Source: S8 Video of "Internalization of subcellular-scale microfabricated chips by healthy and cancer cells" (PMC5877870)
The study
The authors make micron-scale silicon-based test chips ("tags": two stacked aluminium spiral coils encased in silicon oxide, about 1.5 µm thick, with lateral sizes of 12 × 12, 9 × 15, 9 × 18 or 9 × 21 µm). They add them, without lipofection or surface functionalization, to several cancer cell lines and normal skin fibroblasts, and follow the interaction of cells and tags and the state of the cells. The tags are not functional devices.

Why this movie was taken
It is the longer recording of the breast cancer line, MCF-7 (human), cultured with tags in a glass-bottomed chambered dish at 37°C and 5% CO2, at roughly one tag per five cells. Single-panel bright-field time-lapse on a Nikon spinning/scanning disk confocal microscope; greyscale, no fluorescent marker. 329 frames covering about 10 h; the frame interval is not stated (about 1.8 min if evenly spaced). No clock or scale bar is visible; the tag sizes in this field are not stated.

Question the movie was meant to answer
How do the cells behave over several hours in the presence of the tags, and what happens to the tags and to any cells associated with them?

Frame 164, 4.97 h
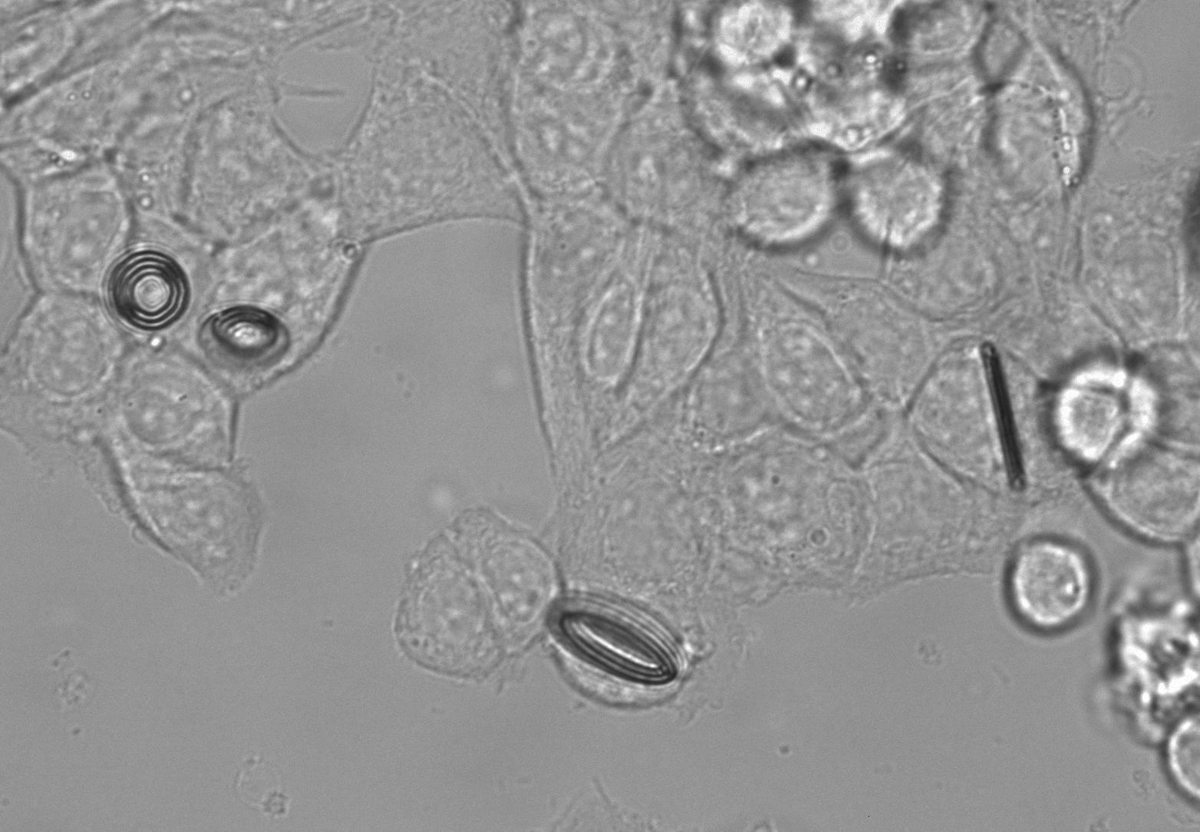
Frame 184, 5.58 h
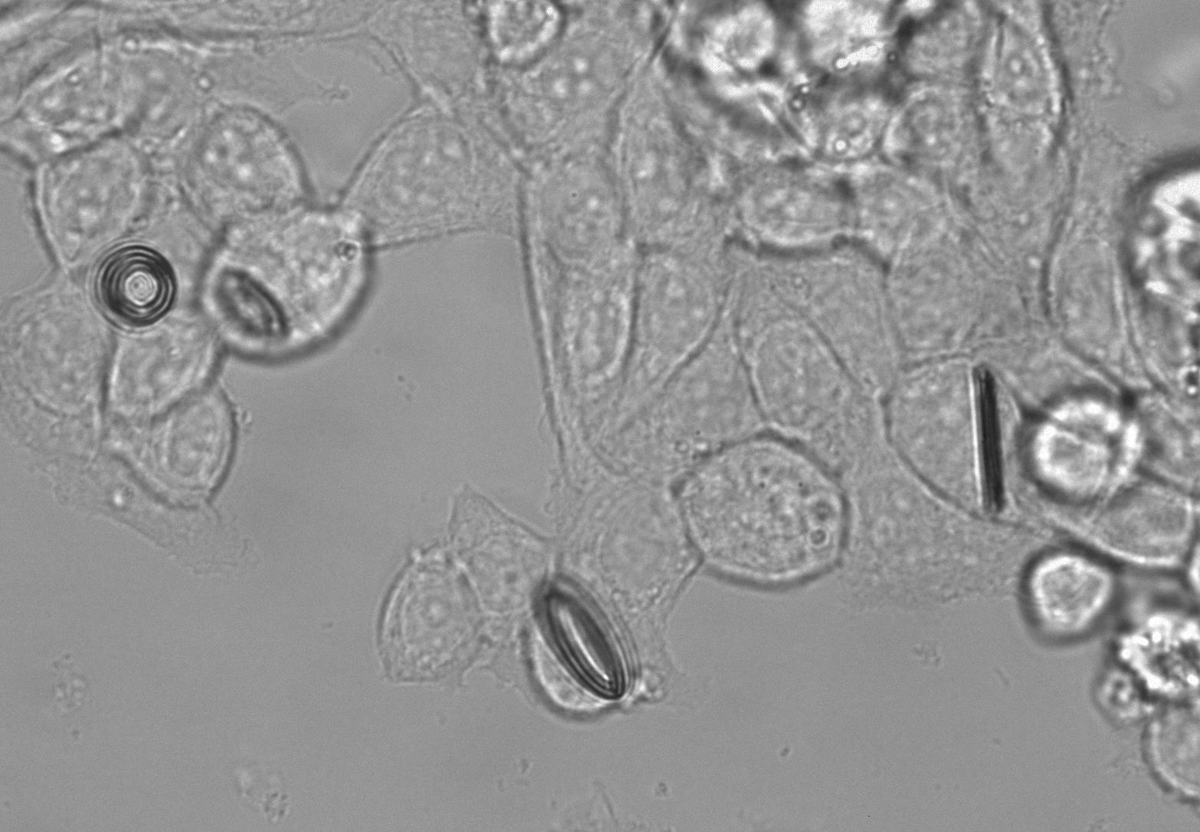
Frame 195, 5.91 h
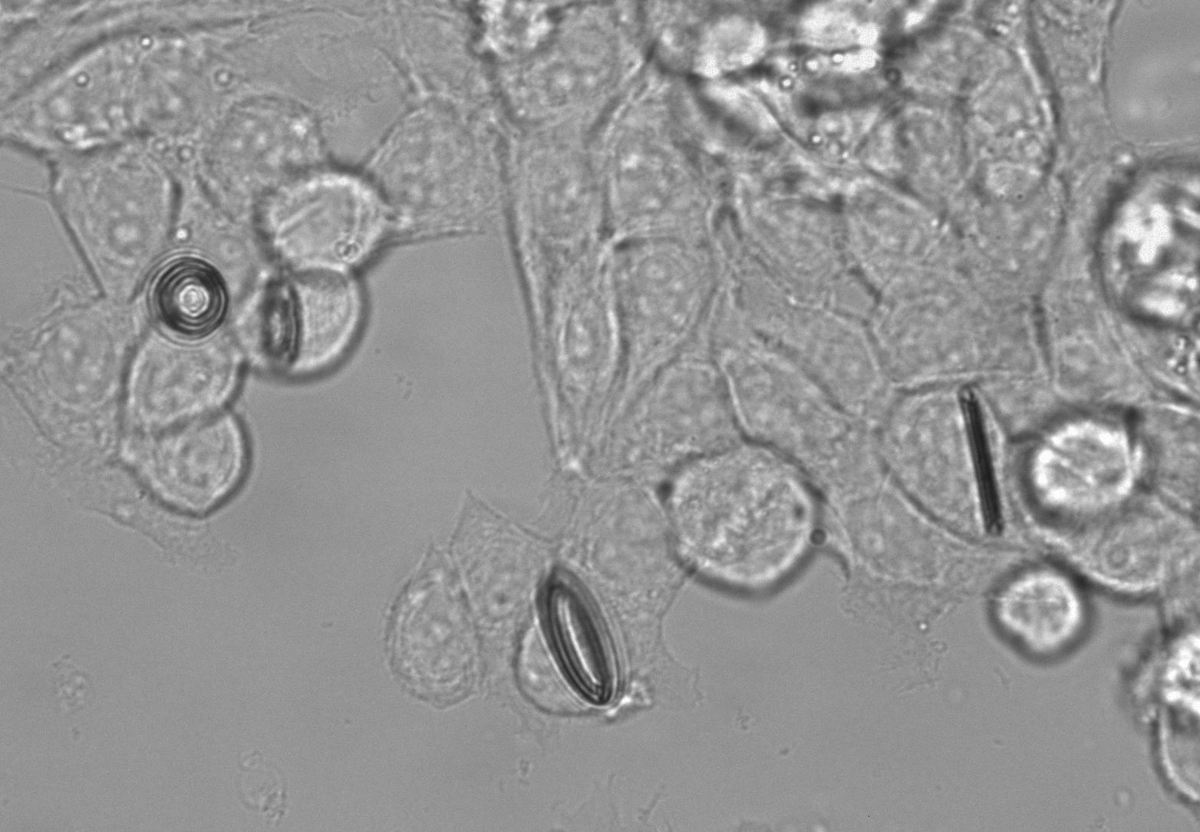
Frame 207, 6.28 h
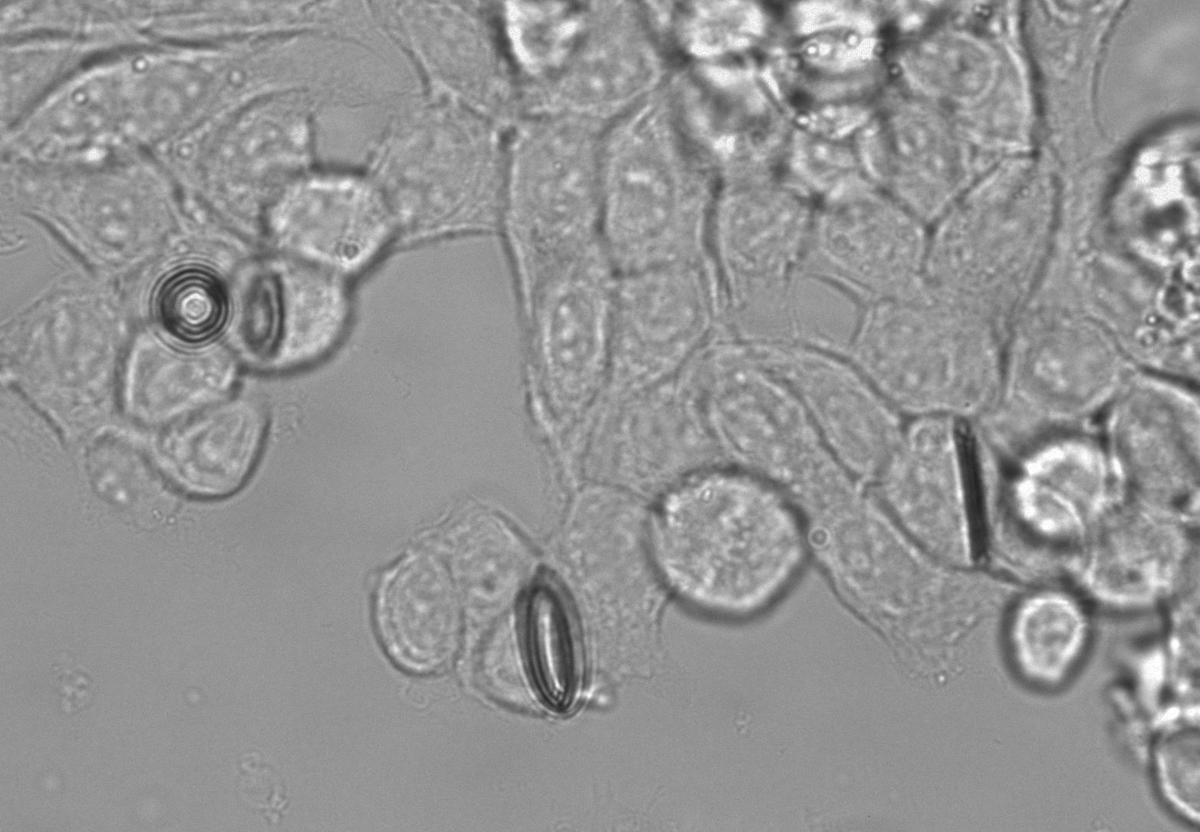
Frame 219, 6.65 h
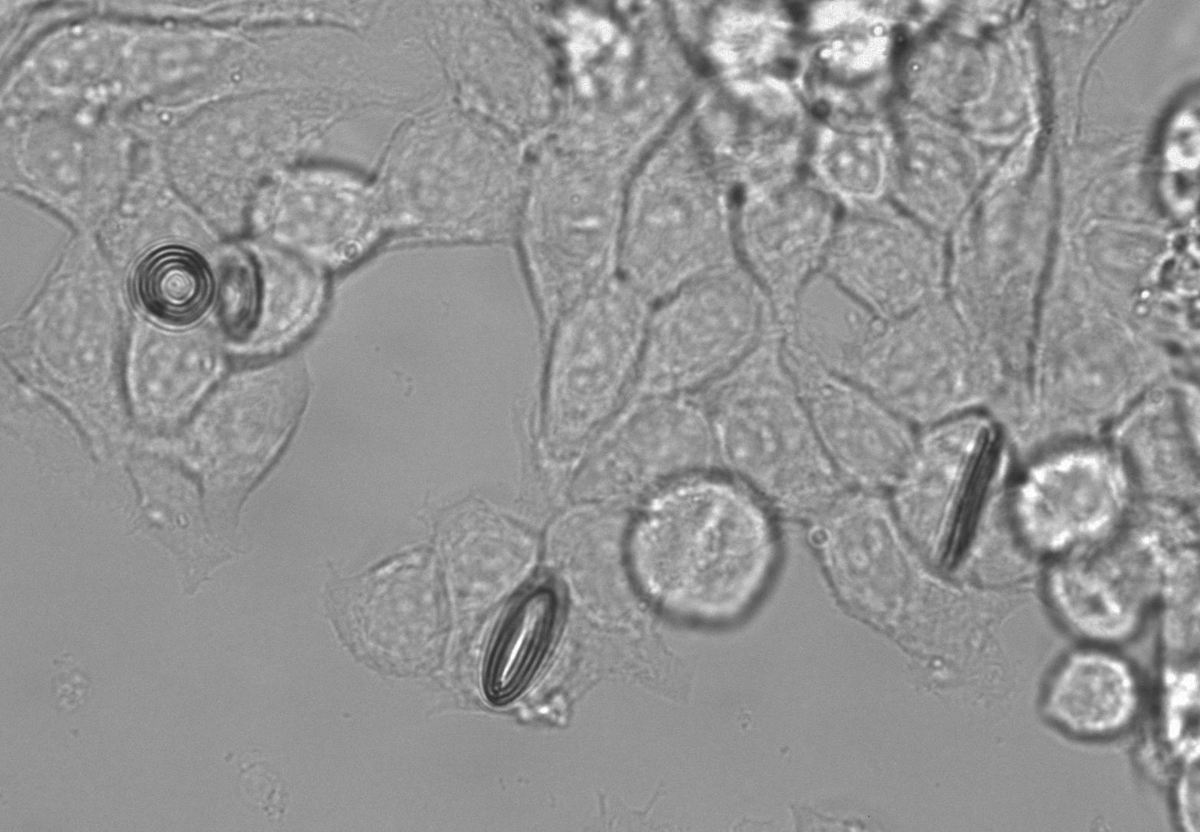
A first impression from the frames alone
The long tag turns mostly one way through roughly half a turn or more in about five hours. Seen: after earlier back-and-forth movement, the long axis lies shallow (upper-left to lower-right) at 4.85 h, is near vertical at 6.28 h, past vertical by 6.55 h, horizontal by 8.57 h and past horizontal by 9.70 h, nearly always clockwise. The notes describe each swing as a local response to neighbours and miss the net direction. Over the same period the axis joining the two neighbouring cells appears to tilt the other way, by a smaller angle. Inference: this could be persistent rotational flow, gear-like coupling between tag and neighbours, or a chance run of independent pulls. Random traction would be expected to reverse more often.

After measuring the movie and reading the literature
Chip turns half a turn, possibly by chance
One long microchip carried by a breast cancer cell turned about 190 degrees, almost all in one direction, over about five hours, but a short-memory random walk could produce such a run by chance and the surrounding cell flow did not clearly explain it.

The turning is real, but nothing shows that it has a special cause. For the one tag in question, followed in all 329 frames, the axis moves clockwise by 190 degrees between frames 160 and 319, with 209 degrees clockwise and 20 counter-clockwise. Over the preceding 160 frames it covered a similar angular path with almost no net turn. A free tag in S6 changed by one degree in the whole movie, so this is not measurement error.

The tests that matter for a cause went largely against one. A random walk with about nine minutes of memory, fitted only to the earlier phase, yields a net turn this large in 6% of preset windows and 25% of movies when any window may be chosen. Sign-flip tests on short blocks look decisive, but lose significance at blocks of 30 frames or more. Tests on many tags or with inhibitors cannot be made here.

The surroundings give mixed evidence. Debris at one tip goes round with the tag by 146 degrees, so the turn involves at least part of the host cell's surroundings. The upper neighbour moves round the tag by 81 degrees in the same sense; a flat cell on the right appears to do so too; the left neighbour goes the other way by 32 degrees. That is two of three, one judged only by eye, from hand-placed positions. The opposite tilt of the line joining two neighbours is confirmed, but follows from their unequal movement and does not show gears. Summed optical flow around the tag is clockwise at 48 degrees, but five of six control points in the sheet are clockwise as well, by 12 to 33 degrees. In frames 115-158 the tag swung 45 degrees the other way and the flow did not follow. Neighbour-driven swirl is therefore possible, not shown.

Of three cell-borne tags measured in other movies, one made a half turn, in the opposite sense, in a lone melanoma cell; the two in breast-cell movies did not, and one of those tracks was patchy. Turns of this size thus occur without a group of neighbours, though in a different, more motile cell.

The most likely account is that the tag is carried round as its host cell shifts, with a direction that chance persistence can supply. The torque, any anchoring of the pivot tip, and whether the tag lies inside the cell are untested. The paper passages and figures examined report no tag angle. The nearest paper opened describes persistent rotation of whole epithelial clusters (PMC9943890). What is left as new is one angle record from one tag.

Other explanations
(1) Sustained swirl of neighbours driving the tag, about 0.15. For: 2 of 3 neighbours go round the tag the same way (one by eye only), and summed flow is +62 deg at 85-130 px and +43 at 130-190 px while the tag turns +187. Against: 1 of 3 neighbours goes the other way; flow was +5 and +6 deg while the tag turned -45 deg in frames 115-158; step correlation of flow with tag turning in frames after 158 is only 0.36 and 0.17; and 5 of 6 control points in the sheet also gave clockwise sums, +12 to +33 deg, one -19, against +48 round the tag. The flow estimator under-reads (recovers +110 of +187 on the tag itself), and control points overlap. (2) Gear-like counter-rotation, about 0.05: predicts opposite flow, not seen; neighbours' own spin was not measured. (3) Intrinsic rotational flow inside the host, about 0.13: untested in bright field. (4) Tracking flip, stage motion or tilt, about 0.02: continuous track, stable length and still free tag.

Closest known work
Nearest opened: PMC9943890 (selected passages): freely expanding T84 epithelial clusters rotate persistently in one direction, either sense equally likely. Same: hours-long one-way turning in small unconfined epithelial groups. Differs: whole clusters, many colonies, no inclusion; here 1 tag, with 1 of 3 neighbours moving the other way. Left as new: only a frame-by-frame angle record of one cell-borne microchip. PMC7279308 (opened by keywords): chip orientation on HeLa contact, no time-resolved turning in the passages found. Not opened, abstract only: PMC8446022 (magnetic intracellular chips), PMC5638882 (active rotational diffusion of endocytosed gold nanorods), PMC4686989 (model of coherent angular motion under confinement).

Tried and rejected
Axis flip: rejected, smooth complete track. Stage drift: debris registration was unreliable, so bearings are relative to the tag; translation cannot turn an axis. Gear coupling: opposite flow not found. Neighbour swirl as shown cause: withdrawn after sheet control points and the counter-swing were compared. Second long tag in S8: track merged with cell edges, discarded. First S2 track was mostly gaps, redone; steps up to 37-43 deg remain, so the turn was checked by eye. A check returned no output. Searches on rods in cells and rotors in monolayers gave nothing closer. Not possible: many-tag statistics, myosin or actin inhibitors.

